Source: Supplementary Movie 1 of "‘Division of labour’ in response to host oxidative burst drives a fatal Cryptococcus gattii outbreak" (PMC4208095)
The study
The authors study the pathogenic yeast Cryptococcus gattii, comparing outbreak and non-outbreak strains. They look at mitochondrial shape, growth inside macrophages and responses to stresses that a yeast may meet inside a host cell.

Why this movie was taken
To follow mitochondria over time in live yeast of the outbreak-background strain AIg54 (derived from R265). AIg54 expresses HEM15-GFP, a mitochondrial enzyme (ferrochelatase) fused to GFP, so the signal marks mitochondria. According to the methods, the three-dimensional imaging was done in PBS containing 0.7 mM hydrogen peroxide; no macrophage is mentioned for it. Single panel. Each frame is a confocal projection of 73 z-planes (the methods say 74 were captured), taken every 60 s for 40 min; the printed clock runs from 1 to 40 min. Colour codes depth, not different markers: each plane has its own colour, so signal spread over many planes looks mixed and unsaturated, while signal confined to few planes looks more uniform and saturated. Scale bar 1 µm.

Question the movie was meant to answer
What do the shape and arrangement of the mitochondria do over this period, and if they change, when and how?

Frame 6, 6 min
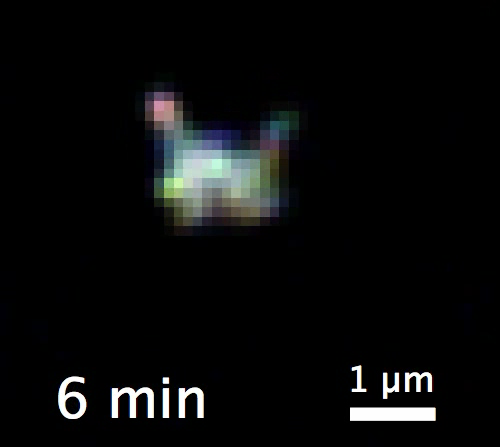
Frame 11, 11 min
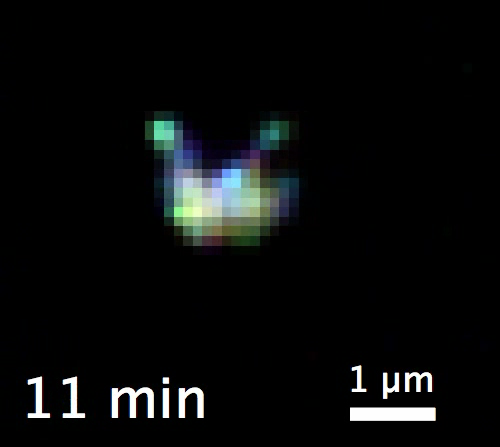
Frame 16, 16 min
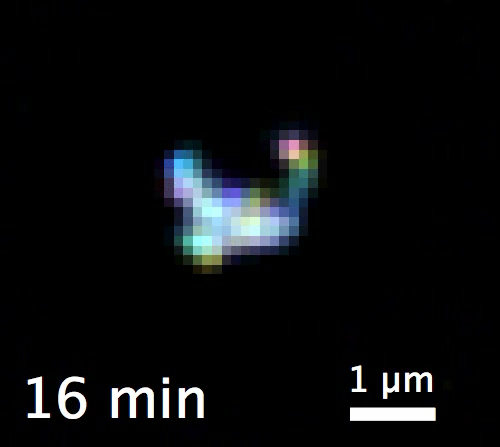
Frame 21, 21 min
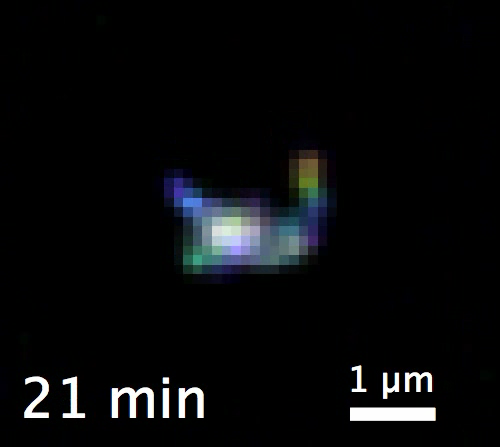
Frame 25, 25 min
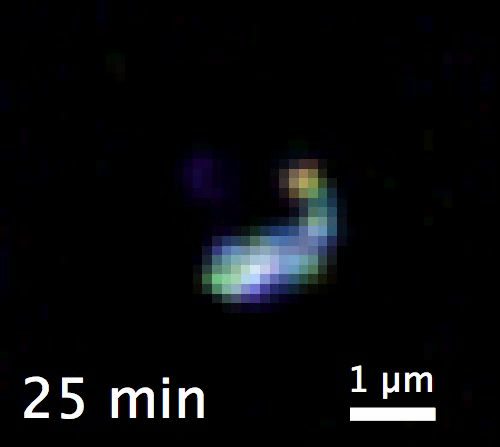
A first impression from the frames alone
Many mitochondrial parts pass through the depth code in the same order, but at different times. The first arm's tip goes through most of the code between about 5 and 22 min, and the opposite arm's tip repeats that order between about 14 and 38 min. The early flank spot (4-16 min) and the basal stem (32-35 min) cover part of it in the same direction. The notes describe single steps of this, but a shared direction suggests a net axial movement of cell or focus, with rolling or internal sliding setting the staggered timing. If so, parts would leave the stack at one end, and some of the apparent thinning would be loss of stacked material rather than remodelling.

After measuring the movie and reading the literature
Depth colours hint the yeast cell drifted
In the one movie of one yeast cell, mitochondrial depth colours shift toward one end of the colour code and one arm fades and broadens there, so some of the apparent change into simple blue tubes may come from the cell drifting or rolling rather than only from mitochondria changing shape.

First, what cannot be tested: the movie has no fiducial, cell outline, depth key or unscaled light, the paper has no second movie, and the raw stacks are not available. Everything below is one cell, and drift remains an inference.

The movie follows one mitochondrial mass in a peroxide-treated Cryptococcus gattii cell; colour stands for depth. The first reader saw four parts pass through the colours in one order. Two of the four, the arm tips, make long sweeps: the upper-left tip from pink through yellow, green and cyan to violet between minutes 5 and 23, the upper-right tip between about 14 and 38. The early flank makes a short run, and the base an ordered run only in the chosen window.

The whole object also cools: red share 0.32 to 0.18, blue 0.33 to 0.53, with 29 of 39 steps in that direction. A directionless walk rarely gives this (P 0.0006-0.004 with blocks of 1-4 min), but with 8-min blocks P is 0.065.

Several measurements speak against a common march. The upper-right tip warms from minute 12 to 22 while the left side cools, base and flank jump back, and the later left branch moves backward until 36. Rigid axial translation alone is excluded. Lateral sliding, about 1.7 um in all, shows the object was not held in place, but its rate matches the colour rate poorly.

One of the two tracked arms may leave the imaged range. From minute 23 to 30 it stays at violet hue 255-258 in 7 of 8 frames, no saturated colour lies beyond violet, and its peak falls from 0.45 to 0.11 of the brightest blue in the same frame while its half-maximum area widens from 5 to 11-16 blocks before shrinking. That resembles defocus past an end plane, though its summed light does not fall smoothly and retraction or bleaching is not excluded.

That thinning of the mass is loss of material is not shown: projected area has no sustained fall, and flattening toward the violet side would also cool the object. I give net axial movement plus rolling about 50% as main source of the colour trend; true tubularization may coexist.

The paper prints these frames in Fig. 2a and reads them as tubularization; passages found do not discuss drift or colour order. Its population counts come from other assays. Drift in 3D time-lapse is well known. What is left is a caution about one movie, to be settled by plotting intensity per plane in the raw stacks.

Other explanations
1. Real tubularization as the authors propose, flattening toward planes on the violet side: about 30% as main source of the colour trend, and compatible with drift. For: saturation 0.25 to 0.67; arms resolve; the model shows flattening at 0.7 of the code gives index -0.14 to -0.54, covering what is seen. Against: does not by itself explain whole-code tip sweeps or the broad violet smear. 
2. Rolling without axial drift, about 12%. For: opposite colour movements at 12-22 min. Against: top, bottom, left and right regions all end cool (means -0.31 to -0.40 at 31-40). 
3. Display or coincidence, about 8%. Frames reach 254-255 each, with up to 2306 clipped pixels at min 39, and may be individually scaled; extremity labels can switch structure. Against: scaling or uniform bleaching does not change hue, and the smear also fades relative to the same frame. 
For the smear itself, retraction or bleaching of an arm near the violet plane remains a rival; widening at 24-29 favours defocus, the return to 5 blocks at 30 may be a detection limit.

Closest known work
Nearest opened: PMC10022679, Fast4DReg (passages): axial and lateral drift in 3D time-lapse is common, caused by thermal expansion or sample movement, and correctable. Same: the kind of artefact. Different: other cells, registration tool, not a depth-coded readout. Left as new: only the possible application to this one movie. PMC4208095 (opened): same movie, read as tubularization, colour order not discussed. PMC6222134 (passages): C. neoformans under 1 mM H2O2 scored diffuse, tubular or fragmented; 50% fragmented and 2% tubular at 3 h; different species, staining and timescale, no depth drift. PMC5943362 (title and opening only): focus control in yeast time-lapse. PMC2722359: not available.

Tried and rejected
Rigid axial drift as sole cause: excluded by opposite motion of parts. Total intensity as a test of loss: frames appear auto-scaled. Depth fit to rainbow tables: open tables leave residuals 0.07-0.16, the cyclic table fits only because parameters equal data, so no depth in um is given. Naive P of the trend: replaced by sign-flip test, which fails at 8-min blocks. First ghost profiles at fixed coordinates missed the object; redone by connected components. Sustained loss of projected area: not found. Lateral drift as proxy for axial drift: poor match in time. Ghost total light as a smooth fall: not found.

